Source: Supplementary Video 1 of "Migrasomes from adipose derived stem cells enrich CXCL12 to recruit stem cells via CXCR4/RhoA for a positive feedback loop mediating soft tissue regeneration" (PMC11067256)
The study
The authors ask whether migrasomes, membrane-bound organelles described in other migrating cells, take part in soft tissue regeneration in mice, and whether adipose-derived stem cells (ASCs) make them. ASCs are isolated from inguinal fat of C57/BL6 mice and cultured, used at passage 3-5.

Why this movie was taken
It is part of the basic description of cultured ASCs, with no inhibitor or knockdown mentioned. It is live-cell time-lapse confocal microscopy. The single colour, orange on black, is most likely WGA-Texas Red, a fluorescent lectin that labels cell membranes and is used as a probe for migrasomes in living cells; it is not specific to them. One panel, 12 frames, about 11 distinct. Frame interval, total duration and scale are not given, and no clock or scale bar is seen in the frames supplied.

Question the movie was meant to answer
Do WGA-labelled structures on or around living ASCs change over time, and if so, where and how?

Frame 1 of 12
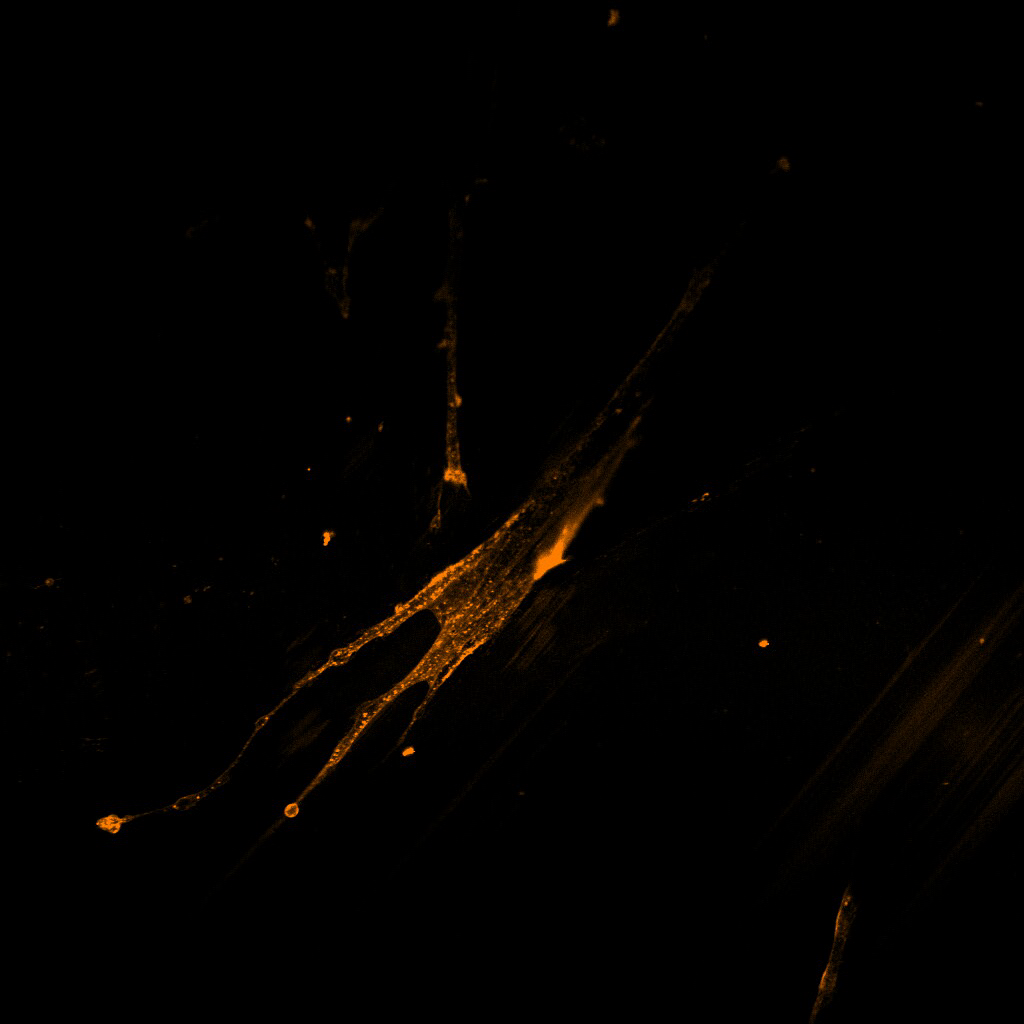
An adipose-derived stem cell, a fibroblast-like mesenchymal cell, lies stretched along one axis. Such cells crawl by pushing actin-driven protrusions forward, gripping the substrate through integrins and pulling the rear free. In other migrating cells the retracting rear draws out thin, membrane-covered retraction fibres, and migrasomes swell on them where tetraspanins and cholesterol cluster [PMC11081009]; when the fibres break, the migrasomes stay behind and can deliver their contents to other cells. WGA binds sialic acid and N-acetylglucosamine on membrane glycoproteins, so it outlines plasma membrane, fibres and vesicles alike, though in other cells it labels migrasomes more strongly than the fibres [PMC6389894]. The movie asks whether such structures on these cells grow, move or detach.

At the start, the central cell has a broad body that splits into two long processes and a shorter, thinner one. The many puncta in the body are probably endosomes carrying internalised WGA, perhaps with some surface clusters. The longest process narrows to a beaded strand ending in a swelling. Its neighbour already bulges sideways partway along and narrows to a hollow ring, as expected of a membrane-bound vesicle with unlabelled contents; a faint strand continues beyond the ring, so the ring may sit on a fibre. Both swellings are migrasome candidates, but a rounded retracting tip or a bleb would look similar. Isolated bright spots away from the cell could be shed vesicles or lectin aggregates. One frame cannot show which end is the rear.

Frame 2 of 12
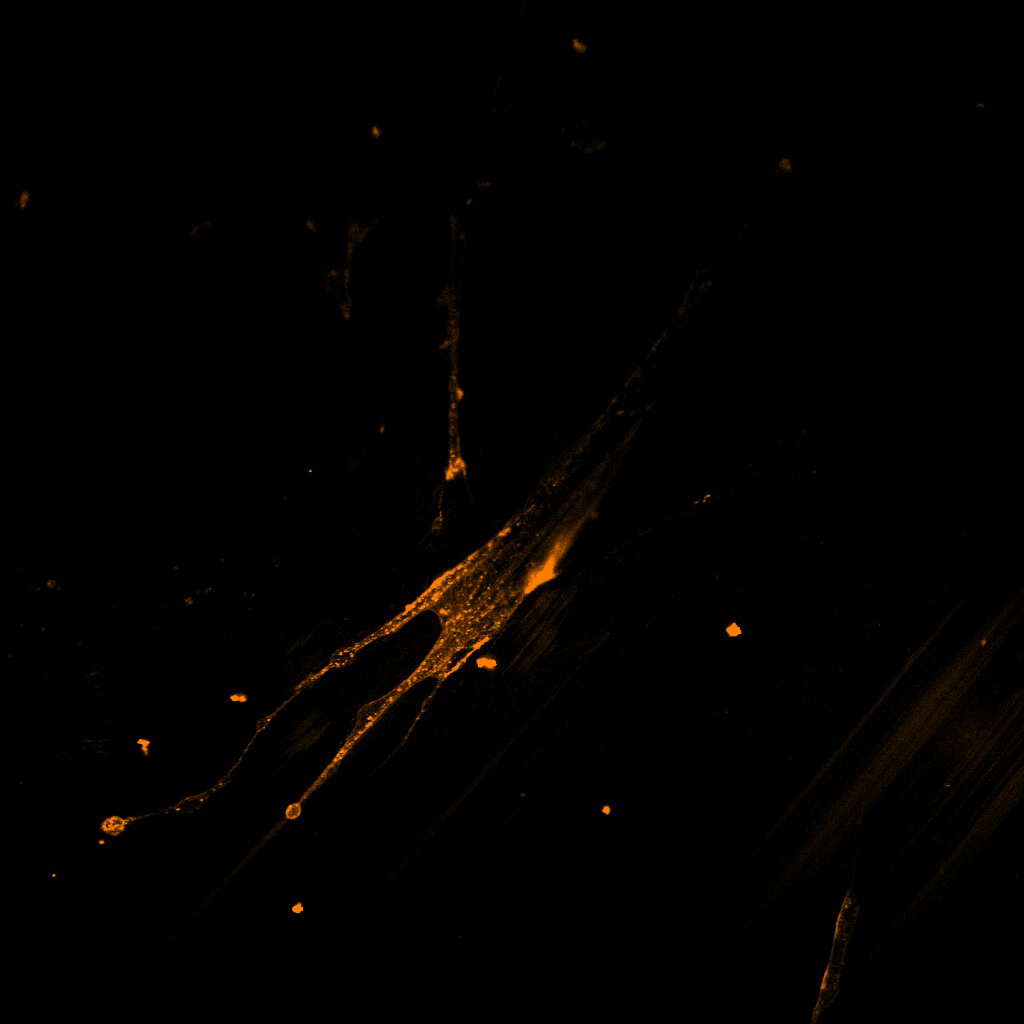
The stem cell is drawing in one margin while its long processes hold. The bright, probably folded edge of its far extension and a small knob farther along that edge both slide toward the processes, by roughly one diameter of the second process's ring. Two landmarks moving together suggest real retraction, probably actomyosin-driven, rather than a focus change. The processes barely shift, so integrin adhesions are probably still anchoring them. One retracting margin does not establish which end is the rear.

The terminal swelling on the longest process goes from irregular to a rounder, WGA-outlined compartment with puncta inside. Its neighbour's hollow ring stays attached, slightly larger and more oval, and the strand beyond it is brighter, perhaps through focus. Rounding fits membrane and fluid collecting in a swelling, as in a maturing migrasome, but a tip losing adhesion would round up too. Vesicles inside would resemble those described in migrasomes elsewhere, though WGA cannot identify them.

Most of the bright, compact particles away from the cell have changed position or been replaced, including one now beside the body. Migrasomes left on fibres should stay put, so these are more likely drifting lectin aggregates or debris than shed organelles. The specks newly seen near the longest tip cannot be traced to it.

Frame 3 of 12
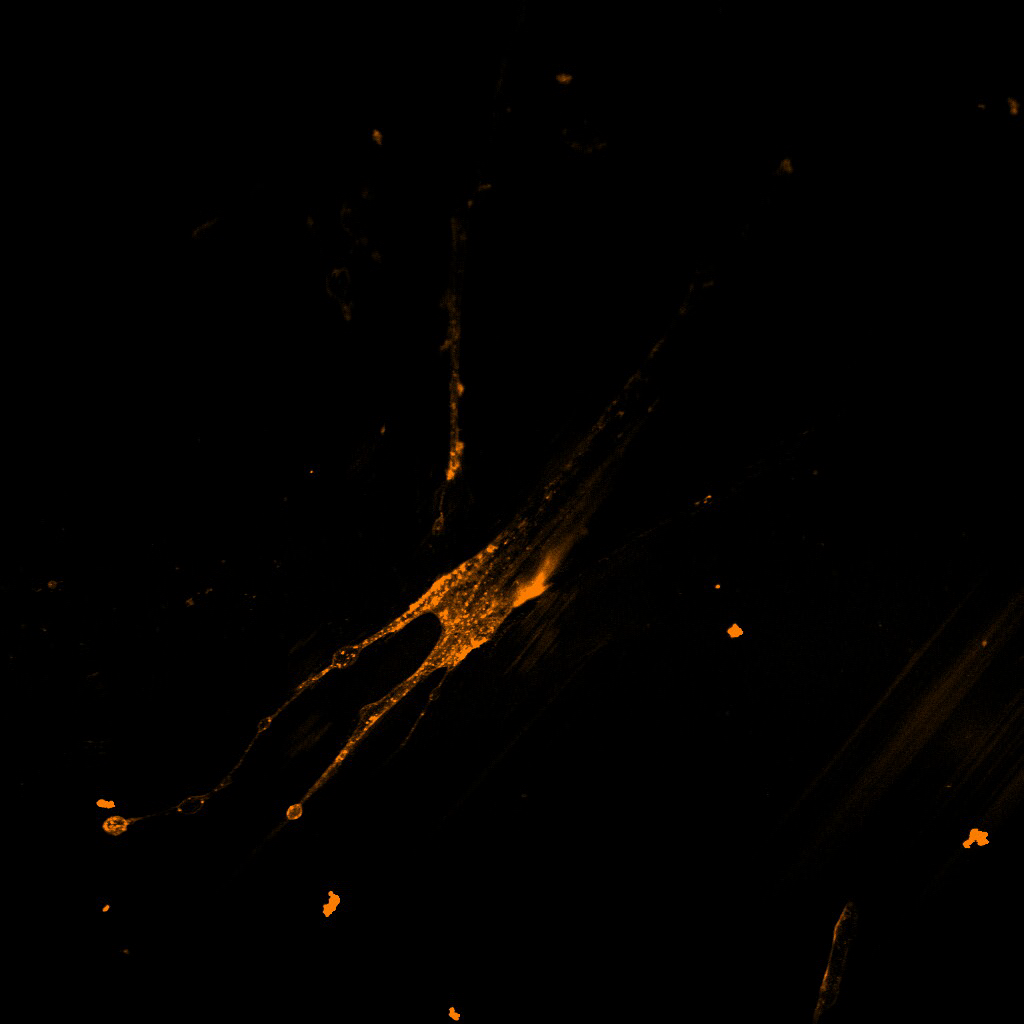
The stem cell keeps drawing in its margin. The bright edge of the far extension slides on by somewhat more than one ring diameter. Near the third process the body's lower edge has also drawn in, so that process now joins the body through a thin neck, as a strand drawn out by a withdrawing edge would. The elongated bulge on it rounds into a bead and lies nearer the body than before, so the strand has been pulled inward as well as remodelled.

On the longest process, the swelling nearest the body grows rounder around several bright puncta, and an oval compartment near the tip widens; both keep their places. Migrasomes elsewhere swell on retraction fibres this way, but a thinning process can also pearl when membrane tension rises or its cytoskeleton weakens. The swelling near the body, on a thick process, is more likely a varicosity. The tip swelling and the second process's ring stay attached.

Neighbouring cells are also withdrawing membrane. One process loses its flared end above a small tip, with fine strands lying below where the flare was. A second, branched one breaks up into loops and a separate blob. The tip of a third, near the field's edge, steps back slightly. The bright particle beside the stem cell's body has gone, supporting loose debris.

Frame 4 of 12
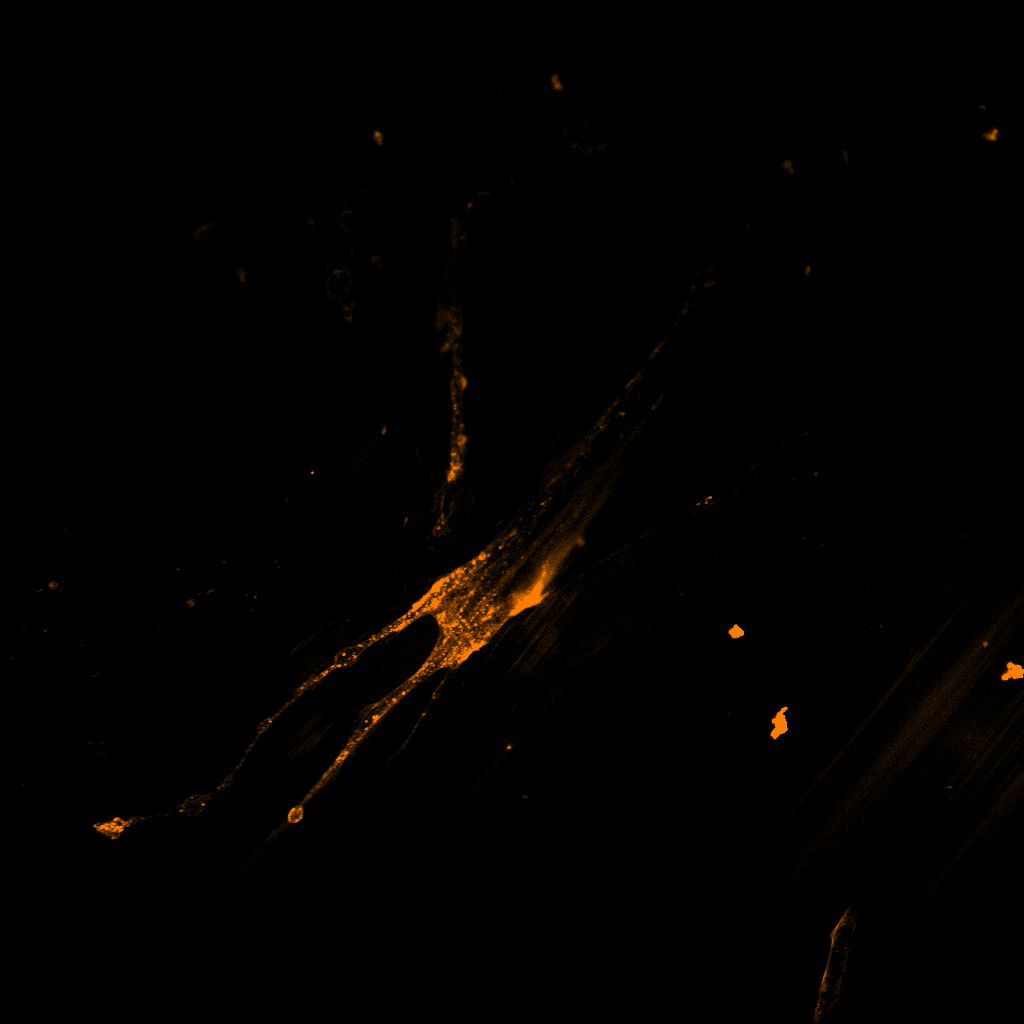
The stem cell's tip swelling on the longest process is collapsing: the round compartment becomes longer, flatter and lobed, with a point facing away from the cell. Its other swellings do not follow. The compartment nearest the body stays round around its puncta, the oval farther out stays wide, and the thin third process keeps its bead. The collapse is therefore local, perhaps from lost fluid, changed adhesion or membrane drawn away at the tip, and not a general flattening. This weakens rounding at that tip as a sign of migrasome maturation; unstable swellings on fibres also shrink back in other cells [PMC9950420].

The second process's ring stays attached and becomes more oval, and the faint strand still continues beyond it, so it may sit on a fibre; it remains the better migrasome candidate. The margin of the far extension retracts a little more, by less than in either earlier interval, so the withdrawal is slowing. The neighbour's small tip holds its place as a bright spot with a looped outline, and fine strands fan out between it and the blunted process.

Large aggregates have jumped far across the field, as loose debris would.

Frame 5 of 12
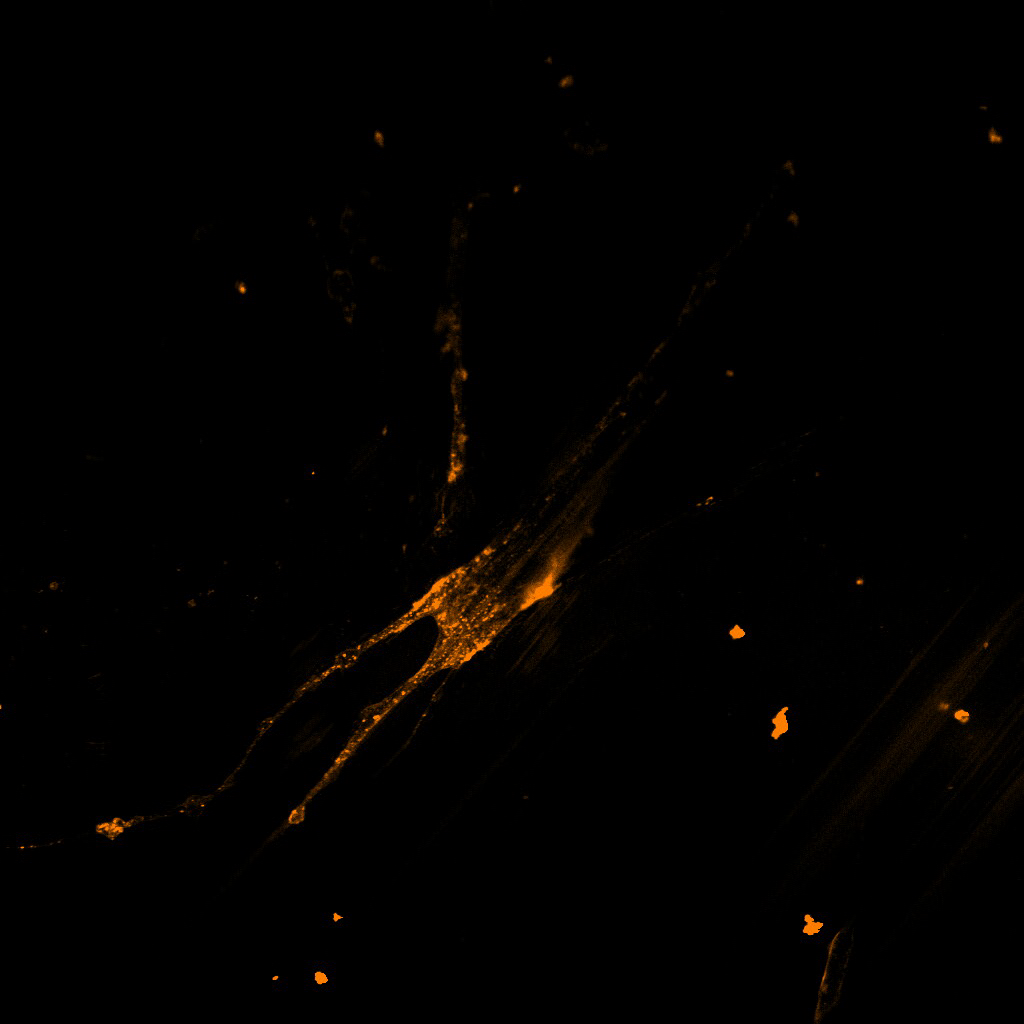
The stem cell's longest process now has a thin, beaded strand beyond its swollen tip, reaching out of the field, where no such strand was visible in any earlier frame. Focus differed among those frames, so refocusing alone is an unlikely cause. The cell may have extended a protrusion or drawn membrane out of the collapsing tip, or another cell's fibre may have made contact; one frame cannot separate these. The tip swelling is now smaller, clumped and without a clear vesicle outline, which would fit membrane passing into the strand, but that link is a guess. A swelling on a thin fibre is where migrasomes form in other cells, yet here the swelling came before the strand.

The beads nearer the body and the sideways bulge of the second process persist. That process's end ring stays attached but is more irregular, with a dimmer rim. The far extension's bright margin, which had been drawn in, moves back away from the processes by nearly one ring diameter, so the retraction has partly reversed.

The neighbour near the field's edge withdraws its tip by more than a ring diameter. Two large aggregates have held place and shape since the last frame while others come and go, so staying put alone does not identify a migrasome.

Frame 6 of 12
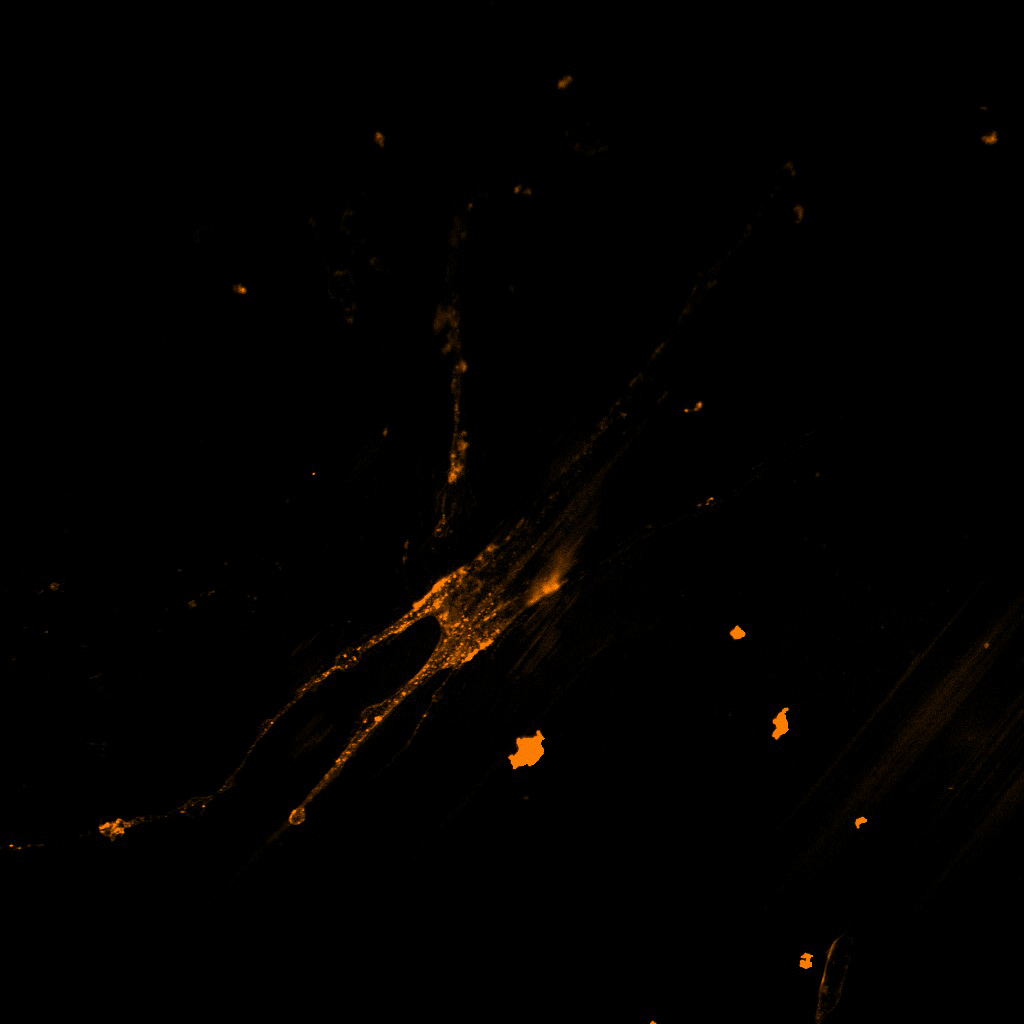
The stem cell keeps its two membrane compartments on the second process. The end ring recovers from last frame's irregular shape into a rounder, hollow vesicle, slightly wider and still attached, with the faint strand continuing beyond it. The sideways bulge keeps its WGA-outlined membrane, now with a dimmer interior, like a bleb or a locally lifted membrane sheet. Because that bulge sits on a thick process, I would not call it a migrasome; the end ring remains the better candidate.

The longest process keeps its clumped swelling and the broken strand beyond it, so that strand is not a one-frame artefact. Its beads now lie farther out, so the strand is still moving or being pulled taut. The body's thick edge dims and narrows while shifting slightly farther from the processes, consistent with a fold relaxing or leaving focus; both processes hold position.

Beside the body, below the neighbour's tip, two bright spots now lie in a row, with a faint line running from them to the stem cell's edge. Bright particles had passed here in the last two frames, so these may be captured debris, though beads on a thin protrusion would look alike. The large clump newly present on the other side has no visible precursor on the cell, so it is probably settled debris rather than shed membrane.

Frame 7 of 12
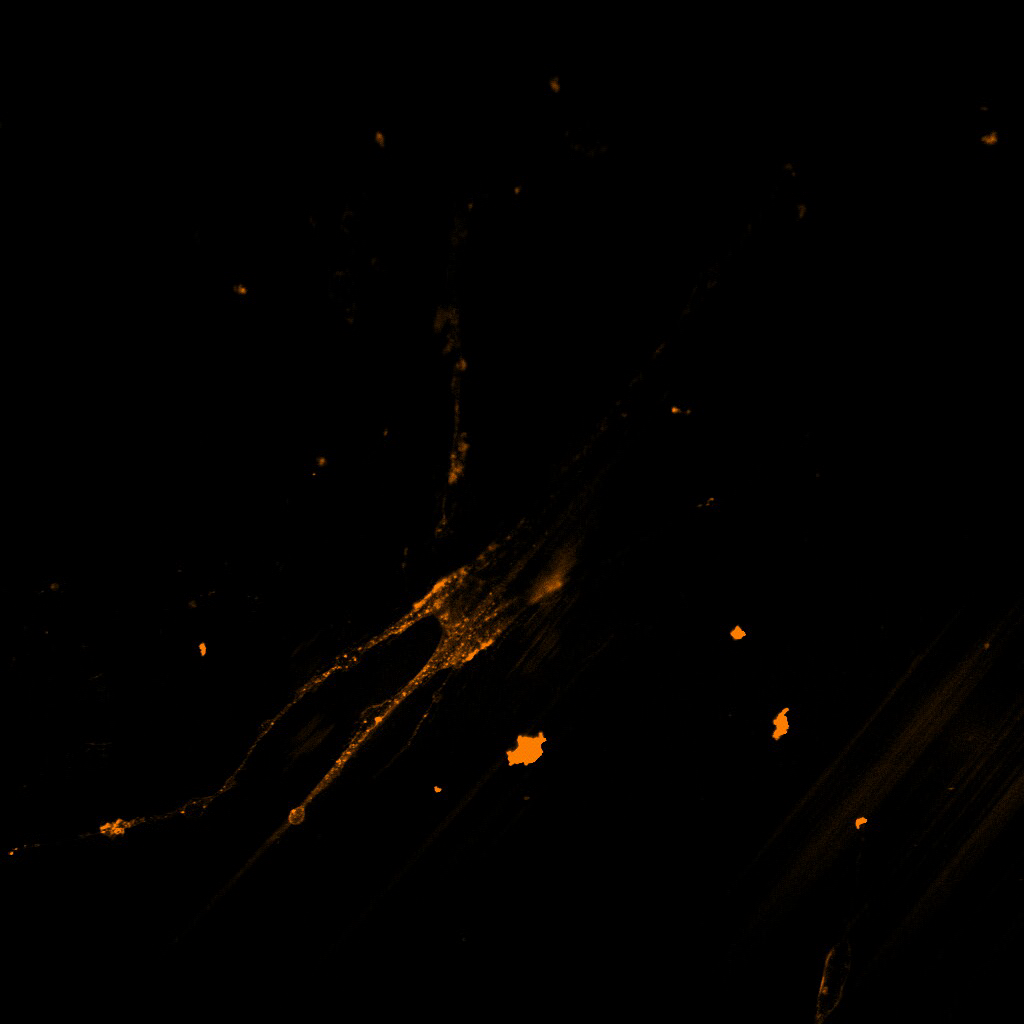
The stem cell keeps its compartments where they were, and the clearest change on it is at the end of the second process. The ring there is now a smooth, closed oval, slightly elongated along the process, and its interior looks more filled with WGA signal. The strand beyond it is brighter and can be followed farther, which supports the view that this swelling sits on or over a fibre.

I would not read the strand as new growth. The body's far end and thick edge dim while faint, streaked, probably substrate-level membrane brightens elsewhere, so the focal plane may have dropped slightly. That could also explain the fuller-looking ring, since an optical section grazing a vesicle's surface shows membrane across its face.

The sideways bulge persists with little change, as do the longest process's clumped swelling and the strand beyond it. The two spots beside the body keep their spacing while shifting slightly toward it, as if carried by one strand.

The neighbour near the field's edge withdraws a little farther, and at this lower focus faint strands can be seen in the track it has left, as a retraction fibre would look. No clear bead has swelled on them; the bright particle at their far end was already present, full-sized, one frame earlier. Nothing has visibly detached from the stem cell, which has not advanced.

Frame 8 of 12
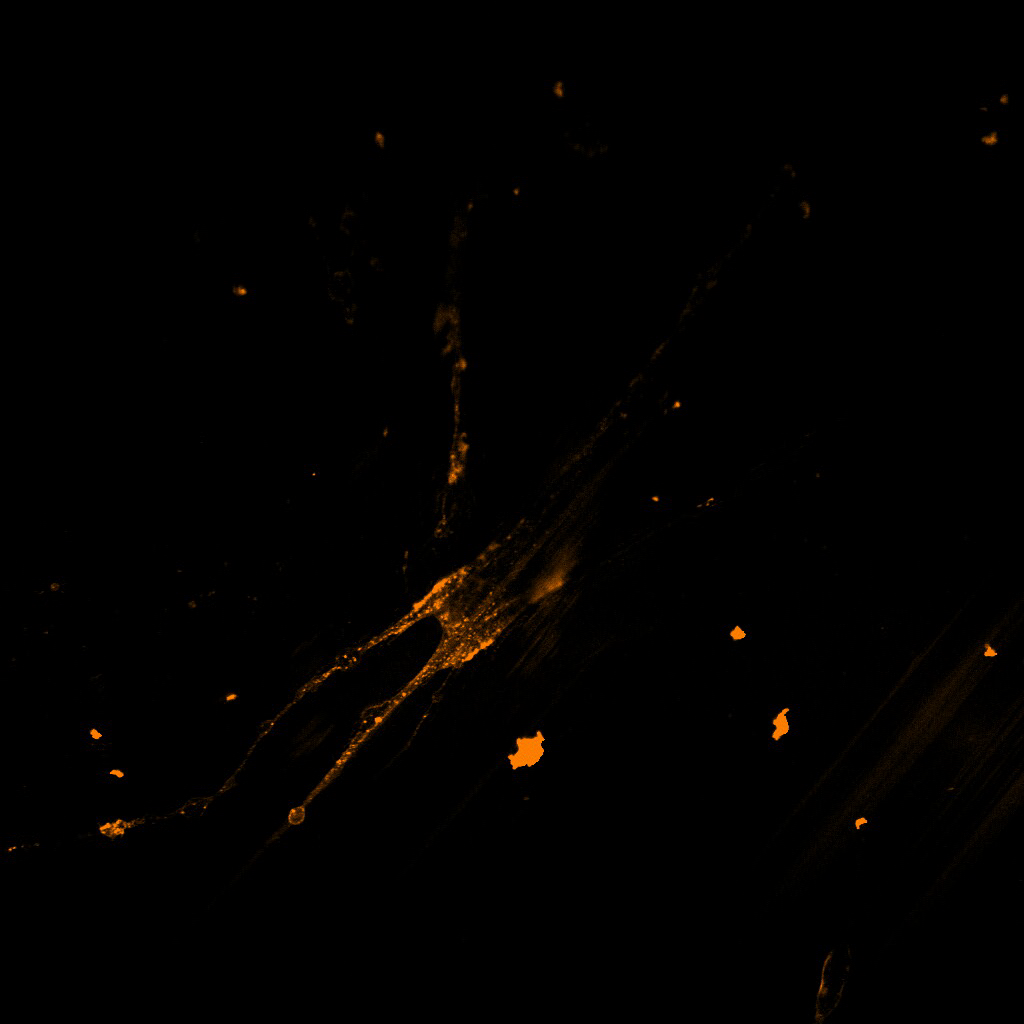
The stem cell is essentially holding still, and its membrane compartments persist without visible growth or release. The second process keeps its closed end ring, now slightly rounder, with speckled WGA signal across its face. The strand beyond it has dimmed again while the body's far extension brightens, the reverse of the last interval. That supports a small focus shift rather than strand growth or loss. The ring's speckled face outlasts this shift, so some labelled membrane may really lie inside it, though a grazing section is still possible.

The sideways bulge, the oval compartment farther out on the longest process and the third process's bead all keep their size, so these are lasting varicosities or vesicles rather than passing beads. The clumped swelling and beaded strand beyond it stay in place.

Several compact particles newly appear near the longest process, but no part of the cell is lost to match them, so drifting aggregates remain likelier than shed migrasomes.

